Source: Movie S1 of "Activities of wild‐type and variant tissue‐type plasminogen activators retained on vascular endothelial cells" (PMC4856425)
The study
The authors express GFP-tagged wild-type or variant tPA in EA.hy926 cells, a human umbilical vein endothelial cell-derived line, film its secretion, and measure plasminogen activation and fibrin clot lysis on the cells.

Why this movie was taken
It is the wild-type example; a companion movie shows a variant. Cells were transiently transfected with wild-type tPA-GFP and filmed without stimulation at 37 °C by total internal reflection fluorescence (TIRF) microscopy (60x oil objective, 488 nm excitation), which excites only fluorophore in the immediate vicinity of the plasma membrane. The single greyscale panel shows GFP fluorescence (brighter = more signal) in a small cropped part of a cell; tPA-GFP is carried in secretory granules. A grey-level bar is at the right. Frames were taken at 3.2 per s; the printed clock runs from 0:01:00.918 to 0:02:38.089 (about 97 s). No length scale is given for the crop.

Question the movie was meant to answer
How does the wild-type tPA-GFP signal of individual granules near the plasma membrane change over time in unstimulated cells?

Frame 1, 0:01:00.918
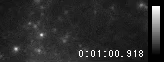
The endothelial cell is holding wild-type tPA-GFP in separate granules at or near its plasma membrane, before any release can be identified. tPA is a serine protease that converts plasminogen to plasmin, which dissolves fibrin, so when and how long it appears on the endothelial surface helps set local clot lysis. The cell packages it through the ER and Golgi into secretory granules, which travel to the membrane, dock and fuse through SNARE proteins. Some granules fuse without stimulation. In earlier work on endothelial cells, tPA often lingered at the fusion site, held through its non-catalytic heavy chain, and PAI-1 binding helped it detach.

The test here is how each granule's signal evolves. Fusion could brighten a spot, because GFP is partly quenched in an acidic lumen and recovers when the opening pore neutralises it; decay then reports how fast tPA-GFP leaves. Movement toward or away from the membrane also changes TIRF brightness, so time course and spread matter.

Now two granules stand out as compact, bright puncta among many dimmer ones, which probably lie deeper, carry less cargo or are more acidic. No halo of spreading cargo is evident, but one frame cannot tell docked granules from ones already opened.

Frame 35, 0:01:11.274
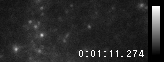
The cell probably already has one open granule, while it brings another to the membrane. Of the two bright granules, the lower brightens in place by about a quarter between about 0:01:01.2 and 0:01:02.1. Its core then fades to about two thirds of the peak by 0:01:11.3, while the haze around it goes on widening for the first 2 to 3 s. A core that falls as its surroundings brighten is what tPA-GFP leaking onto nearby membrane would produce, and it is harder to explain by a retreating granule. The rise is small, though, so an earlier opening, or a shift relative to the membrane, remains possible.

The upper granule stays compact and nearly steady over the same seconds, so bleaching alone cannot explain the loss below it. It may be docked, or opened with its cargo held.

To the right of the main cluster, a granule is faintly visible by 0:01:09.1. It travels toward its later position over about 1.5 s, brightens and then stops, with no cargo spreading from it. This favours a motile granule, probably carried along the cytoskeleton and captured at the membrane, over sudden de-quenching at a fixed fusion site.

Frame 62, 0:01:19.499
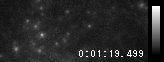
The cell keeps exchanging granules at its membrane while most of its wild-type tPA stays packaged, and no new release is clear. Below the elongated pair right of the main cluster, a granule appears at about 0:01:16.8, reaches its level within about 1 s and then holds nearly steady in place. Another, dimmer granule appears above the isolated one at about 0:01:16.5 and also stays. Quick arrival followed by a stable, modest signal suggests capture at the membrane; slow lumen neutralisation would be expected to go on brightening. Another granule, near the top, also brightens, while one close to it shifts and then is lost from view within about 3 s, more like transport out of the evanescent field than discharge.

The left granule of the main cluster creeps sideways until about 0:01:14 and then stops, so it was at first probably only loosely tethered. The isolated granule to the right now holds nearly still, as expected after capture at the membrane.

The two brightest granules stay in place. The lower one keeps dimming but retains a distinct core, so any loss of tPA-GFP is slow or partial.

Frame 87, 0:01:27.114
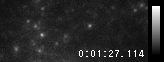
The cell continues to turn over granules at its membrane while most tPA stays packaged, but one granule now changes in a way that could be early fusion. The isolated granule, nearly stationary since its arrival, stays moderate until about 0:01:23.5, then brightens over the next 3 to 4 s to rival the brightest granule, with almost no displacement. Lumen neutralisation through a narrow pore, relieving GFP quenching, would do this, but so would settling closer to the membrane. It stays compact, so no tPA-GFP is seen escaping; its later decay should be more telling.

Near the top, a granule vanishes within about 1.2 s with no visible cloud, suggesting retreat or, less probably, a very fast discharge. Another appears equally quickly at the far right beside an existing granule and remains, as if captured there. The elongated pair rearranges into one diffuse patch, probably through movement.

The lower bright granule keeps dimming slowly in place, while the upper holds nearly steady, consistent with retained cargo.

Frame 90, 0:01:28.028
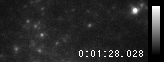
The cell now shows its first convincing exocytosis: one granule of the far-right pair, which reached the membrane about 7 s ago and stayed dim and essentially stationary until 0:01:27.419, flares by 0:01:27.724 to become far brighter than any other granule. So large a jump within about 0.3 s, without sideways travel, is best explained by a fusion pore opening: external buffer neutralises the acidic lumen and tPA-GFP already packed there regains its fluorescence. Moving closer to the membrane could add signal, but earlier arrivals gave far smaller rises, including this granule's own, which was just as quick.

At 0:01:28.028 the spot is still intense and broader, so most tPA-GFP has not left in the first 0.3 s or so. The surrounding halo may be cargo starting to spread, but the saturated core makes blur from a very bright source equally possible.

The isolated granule has dimmed slightly in place without a cloud or comparable flash, which weakens the early-fusion reading of its brightening and favours small movements relative to the membrane. Unstimulated granules evidently fuse individually, since the others show no such flare.

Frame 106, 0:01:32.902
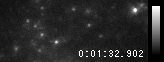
The far-right granule now sheds part of its tPA-GFP while keeping an intense, fixed core. Its outer haze goes on brightening until about 3 s after the flare, beyond the point at which the area close to the core has stopped rising, which fits tPA-GFP spreading over the membrane better than blur alone. By 0:01:32.902 the rim of the spot has fallen by about a third from its peak. The core is saturated, so its own loss is hidden; what stays may be held by the tPA heavy chain or a narrow pore.

A second fusion is likely just above the isolated granule. A granule that had waited there, dim and stationary, for about 12 s jumps several-fold within one 0.3 s interval at 0:01:28.942. Its core then halves in about 3 s while a weak haze briefly widens and a soft patch remains, so this cargo leaves faster. A third follows beside the diffuse patch right of the main cluster: the granule that arrived about 15 s ago jumps by 0:01:31.684 almost in place and loses almost nothing over the next 1.2 s.

Near the top, left of the second site, a granule appears within about 0.3 s and then flickers without a halo, favouring approach. Fusion still appears to be granule by granule.

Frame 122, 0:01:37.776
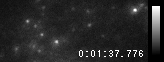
The cell's opened granules now lose tPA at clearly different rates. About 10 s after its flare, the far-right granule is still the brightest and has not moved, but the rim around its saturated core has fallen to less than half its peak, so a large part of its cargo has probably left while the rest stays. The granule beside the diffuse patch keeps nearly all its core about 6 s after its jump, while the haze around it grows. That fits an opened granule from which tPA-GFP seeps slowly onto nearby membrane, although another granule may add to the haze.

A granule at the lower left loses cargo fastest. It brightens from 0:01:33.816 to a peak near 0:01:34.4, then its core halves in about 1.5 s while haze continues to widen for most of a second. A smaller fusion with quick tPA spread is the likelier reading, though the rise is modest and the centre shifts slightly.

The left granule of the main cluster brightens in place by about two thirds between 0:01:35.9 and 0:01:37.2 and stays, with little halo. Settling closer to the membrane or slow lumen neutralisation could do this. The flickering top-centre granule dims sharply within about 0.9 s without a cloud, probably by retreating, and a dim granule to the lower right shifts sideways, then slightly back.

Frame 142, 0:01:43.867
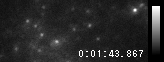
The cell still holds tPA at its brightest fusion site while granule delivery continues. About 16 s after its flare, the far-right granule remains intense and fixed. Having lost about half its rim signal in the first 10 s, it now declines more slowly, by roughly a seventh over these 6 s. That two-speed course suggests that part of the tPA-GFP left early and part is held, although core saturation still hides some decline.

The second candidate now behaves more like an opened granule: its core dims in place while haze widens around it, chiefly on the lower-left side from about 0:01:40.5. Slow escape of tPA-GFP onto nearby membrane would explain this, but the lopsided haze could instead be a deeper granule drifting alongside. Further to the lower left, the patch left after the probable smaller fusion loses its remaining core and fades, again consistent with cargo loss.

The dim granule at the lower right travels toward the cluster between about 0:01:39.9 and 0:01:41.7, brightens, then stops, which fits transport followed by capture at the membrane. Another granule, left of the isolated one, appears within about 1 s and stays only moderately bright, more like arrival than fusion.

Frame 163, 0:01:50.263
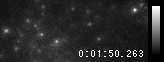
The cell brings another granule to the membrane and may be starting a new fusion at the far left. That granule is faint by 0:01:47.218, then brightens almost in place over about 3 s to rank among the brightest, with a weak halo. The accelerating rise could be approach followed by pore opening, but it lacks the abrupt flare of the far-right event, so approach alone remains possible; its decay should help.

My reading of the lower-right granule as captured was premature: it nearly vanishes by 0:01:44.781, then returns close to the same place from about 0:01:48.131, as a loosely tethered granule moving in and out of the evanescent field would. The granule left of the isolated one shifts sideways and is lost within about 2 s, without a cloud, probably by retreating.

The far-right site still holds an intense core about 22 s after its flare. At the second candidate, both core and lower-left haze fade gradually, consistent with slow loss of tPA-GFP, though movement of a deeper granule could also remove the haze.

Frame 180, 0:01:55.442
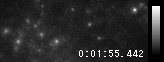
The cell now shows another likely exocytosis, between the far-left granule and the main cluster. A granule that is barely visible at 0:01:51.178 is modest at 0:01:52.091, then flares almost in place by 0:01:52.701. A pore neutralising the lumen would explain this jump, although approach probably contributed to the first rise. Its core then dims over about 3 s, faster than at the far-right site, while a weak elongated haze persists around it. Some tPA-GFP may be spreading, but dim granules already lay above and below it.

The far-left granule loses its sharp core and broadens in place over about 2 to 3 s. That strengthens the case for fusion with fairly quick cargo loss, though retreat could look similar.

The far-right site stays intense nearly 28 s after its flare, so retention apparently differs between granules of one cell. At the second candidate, the lower-left haze sharpens into a small spot around 0:01:53, favouring a neighbouring granule over escaped tPA there.

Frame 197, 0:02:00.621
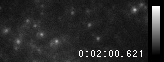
The cell makes no clear new fusion here; it moves granules and keeps tPA at sites that have probably already opened. The granule that flared between the far left and the main cluster still has a softened core about 8 s later. It dims a little more at first and then nearly levels off, so the quick early decline was only partial. Perhaps a mobile fraction of tPA-GFP left first and the rest is bound or held by a narrow pore, though a small retreat after the flare could give the same curve. The far-left granule also stays as a soft spot instead of disappearing.

The far-right site is still the brightest about 33 s after its flare, with a slightly weaker core. Bleaching may contribute to such slow declines.

A top-centre granule dims by about 0:01:57.3, then a spot brightens slightly below it by 0:02:00.6. This is probably the same granule dipping away from the membrane and returning, although a replacement is possible.

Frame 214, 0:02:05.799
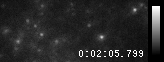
The cell probably starts two more exocytoses, one above the main cluster and one at the lower right. Above the cluster, a dim, stationary granule brightens several-fold within about 0.6 s, by 0:02:02.754. Its core then halves in just over 1 s while the haze around it stays, so pore opening with fairly quick tPA spread is likely.

The lower-right granule, probably the loosely tethered one followed earlier, moves first. It steps away from the cluster by 0:02:01.535 and nearly pauses while dim, steps again and brightens moderately by 0:02:04.581, then flares almost in place with a halo by 0:02:05.799. Approach or a new docking position could explain the first rise; pore opening and lumen neutralisation better explain the second. The halo may be tPA-GFP spreading or blur.

The second candidate fades markedly, mostly between 0:02:03.972 and 0:02:05.799, about 34 s after its jump, and its lower-left neighbour is also lost. Late cargo loss, retreat or membrane retrieval are all possible; the far-right site, still bright 38 s after its flare, argues against a general focus change.

The far-left granule softens further but keeps a weak core. The top-centre granule dims, reappears slightly displaced, then disappears without a cloud, as a mobile, unfused granule would.

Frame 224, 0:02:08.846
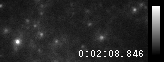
The cell shows another fusion-like flare at a site already used, between the far left and the main cluster, where I inferred exocytosis about 16 s ago. The remaining spot brightens from about 0:02:07.9, reaches a modest level by 0:02:08.237, then becomes the brightest in view by 0:02:08.846, with its centre shifted by less than a third of the spot's width. A second granule fusing at or beside the first would explain this; repeated flares of tPA-GFP at one site have been read as sequential exocytosis in pancreatic β-cells (PMC11795275). Reopening of a resealed, reacidified granule is also possible, and so is a single granule whose earlier flare was only an approach, so that earlier fusion is now less certain.

The lower-right granule peaks at about 0:02:06.1 to 0:02:06.7, then its core loses over a quarter of its flare within about 2 s while a broad haze stays around it. That strengthens the case for fusion with tPA-GFP spreading, faster than at the far-right site, which showed no such early dip and is still a compact spot 41 s after its flare.

At the extreme upper left, partly outside the view, a granule brightens sharply by 0:02:08.541 without a clear halo. The top-centre granule reappears by 0:02:06.409 and is lost by 0:02:08.237, still behaving as mobile and unfused.

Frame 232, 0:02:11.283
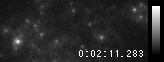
The cell now probably opens another granule just below the long-lived far-right site. Nothing stands out there until 0:02:10.369; a spot then rises over two frames to a peak at 0:02:10.978, with haze around it, and its core has already dropped by about a quarter by 0:02:11.283. A granule that fuses almost as soon as it arrives and discharges quickly would fit best, although rapid arrival and departure is not yet excluded.

The granule that flared again between the far left and the main cluster is losing tPA-GFP. Over 2.4 s its saturated core shrinks in place while the haze around it first widens and then holds, mostly on the upper side. This favours an opened granule with some cargo spreading over the membrane, rather than a simple approach, though it does not settle whether a second granule fused or the first reopened.

The granule at the extreme upper left vanishes by about 0:02:10.1 without leaving haze, as a departing granule would. A granule also reappears at the top centre within about 0.3 s, without a halo, probably returning to the evanescent field. The lower-right granule's early loss has slowed, leaving a soft core and halo, so part of its tPA is probably retained. The far-right site barely changes, more than 43 s after its flare.

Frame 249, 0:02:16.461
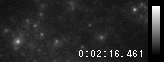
The cell probably releases tPA from a small granule at the top edge, and this one loses its cargo quickly. Just above the mobile top-centre granule, which again vanishes and returns, a spot that had sat there dimly for some 10 s brightens several-fold within one frame at 0:02:13.720. Its core falls to about a quarter over the next 2.4 s, while the haze around it first brightens and then lingers as a diffuse patch. Pore opening followed by spread of tPA-GFP explains this best, though the mobile granule lies alongside and a brief approach and retreat cannot be fully excluded.

The granule below the far-right site loses half of its peak within about 1 s, then levels off as faint haze for the rest of the interval. No such haze was there before it appeared, so it is probably tPA-GFP left behind by a rapid discharge, not the trace of a departing granule.

Above the main cluster, a compact granule appears by 0:02:12.196 and stays without a halo, as in arrival. The granule that flared again has a visibly weaker core from 0:02:14, but keeps it within a broad haze, suggesting partial loss with the rest retained. The lower-right granule also softens slowly in place. The far-right site remains compact nearly 49 s after its flare, so retention still varies widely between granules.

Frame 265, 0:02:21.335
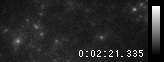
The cell makes no clear new fusion here; it repositions granules while its opened sites lose tPA-GFP slowly. In the main cluster, a granule appears just below an existing one by 0:02:17.375. The two draw together until, by 0:02:19.812, they form one elongated, slightly brighter spot. This stepwise convergence without a halo suggests transport and capture beside a neighbour; their signals simply add, so the brightening needs no de-quenching, and granule-to-granule fusion cannot be inferred.

The isolated granule, up and left of the lower-right fusion site, leaves the spot it has held for nearly 70 s. It has dimmed since about 0:02:15, almost disappears by 0:02:19.812 without a cloud, and returns faintly a short way to the side. A granule can therefore stay docked for over a minute and undock again without any flare. The mobile top-centre granule also fades by about 0:02:19 and, unlike before, has not returned, while the diffuse patch beside it disperses further.

The granule that flared again keeps its core inside a broad haze, both weaker than before, as expected of gradual, incomplete tPA loss. The far-right site remains compact almost 54 s after its flare, still the brightest case of long retention.

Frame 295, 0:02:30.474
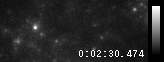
The cell probably carries out another exocytosis, now in the main cluster, where two granules had drawn together. Their joint spot stays modest until about 0:02:28, brightens slightly by 0:02:28.951, then flares within two frames, by 0:02:29.864, into the brightest spot in view, with a halo. Overlap of two granules cannot explain this late jump, so one has probably opened a pore and neutralised its lumen. Compound fusion or closer approach remains possible, and the halo could be spreading tPA-GFP or blur.

The granule that flared again has lost its sharp core and is a soft patch about 22 s after its peak, while the lower-right granule dims to a faint spot about 25 s after its flare. Both fit slow loss of the tPA first retained. The far-right site is still compact almost 63 s after opening and hardly dims in this interval, so bleaching alone cannot explain their decline.

The isolated granule, displaced from its old docking place, flickers faintly nearby without ever flaring, as a loosely tethered, unfused granule would.

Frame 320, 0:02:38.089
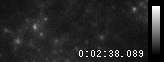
The granule that flared in the main cluster is now losing part of its tPA-GFP, which supports exocytosis. Its saturated core dims in place over about 7.6 s, mostly in the first few seconds, leaving a weak haze and a spot that looks elongated again. The partner granule probably shows through as the opened one dims, so compound fusion need not be invoked, though retreat of a whole granule could also cause dimming.

The cell keeps delivering cargo: a compact granule appears above and right of this site between 0:02:35.652 and 0:02:36.871 and stays, without a halo, as in arrival. A fainter one appears left of the lower-right site by 0:02:35.652, then weakens.

The granule that flared again and the lower-right one persist as soft spots, while the far-right site remains compact 70 s after opening. Across the movie, unstimulated granules probably open one by one and retain wild-type tPA for seconds to over a minute. Heavy-chain binding, known from other work, may explain this, but was not tested here.

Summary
Endothelial cells package tPA, the protease that activates plasminogen, into granules that reach the plasma membrane and fuse there. In this unstimulated cell, granules came and went over seconds, and one upper bright granule held its place throughout while slowly dimming to about a third. Against this traffic, about a dozen flares arose nearly in place, best explained by a pore opening and neutralising an acidic lumen. The clearest were at the far right (0:01:27.724), above the isolated granule (0:01:28.942) and beside the diffuse patch (0:01:31.684); these three granules had waited, dim, for about 7, 12 and 15 s after arriving. Others probably opened at the lower left (0:01:34), the far left (0:01:50), between the far left and the main cluster (0:01:52.701, and again at 0:02:08.846), above the cluster (0:02:02.754), at the lower right (0:02:05.799), below the far-right site (0:02:10.978), at the top edge (0:02:13.720) and in the cluster (0:02:29.864). Haze often widened while the core fell, as spreading tPA-GFP would. Release appears sporadic, granule by granule, and often incomplete.

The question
Largely answered. Most granules changed modestly as they arrived, shifted or vanished without a cloud; the isolated one stayed docked for nearly 70 s and left without a flare. A minority brightened within 0.3 to 1 s (a few over longer), then typically lost half the added signal in about 5 s, with a range from about 1 s (below the far-right site) to about 25 s (beside the diffuse patch). The far-right site lost about half its rim signal in 8 to 9 s, then declined slowly and was still compact at 0:02:38.089, 70 s later. In the companion K-tPA-GFP movie, the brightest flares threw a wide cloud and lost half their core within about 1 s, which suggests that slow loss depends on the wild-type cargo; it is one movie of each. In pancreatic β-cells tPA-GFP also leaves slowly after fusion (PMC11795275). Without a pH or fusion marker, movement cannot be excluded for weaker events; saturation and bleaching limit the rates.

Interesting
First, retention differed between granules of one cell. The far-right site lasted longest in view partly because it began brightest; the granule beside the diffuse patch kept its core longer in proportion. Pore width, resealing or cargo binding could vary. I am fairly confident of the difference, not its cause. Switching external pH would test whether each lumen stays open; a co-expressed soluble luminal cargo would separate narrow pores from tPA binding.

Second, one site flared twice, about 16 s apart (0:01:52.701 and 0:02:08.846). This could be sequential fusion at a hot spot, or one granule resealing and reopening. Confidence is low, because the centre shifted slightly and the first flare may have been approach. A pH-sensitive granule-membrane marker with a SNARE or membrane label could help.

Third, several opened granules lost signal quickly, then levelled off, notably at the far right, after 0:01:52.701 and at the lower right. Mobile and bound tPA pools could explain this; confidence is moderate for the pattern and low for the cause. Unsaturated faster imaging, photobleaching recovery and added PAI-1 would test it.

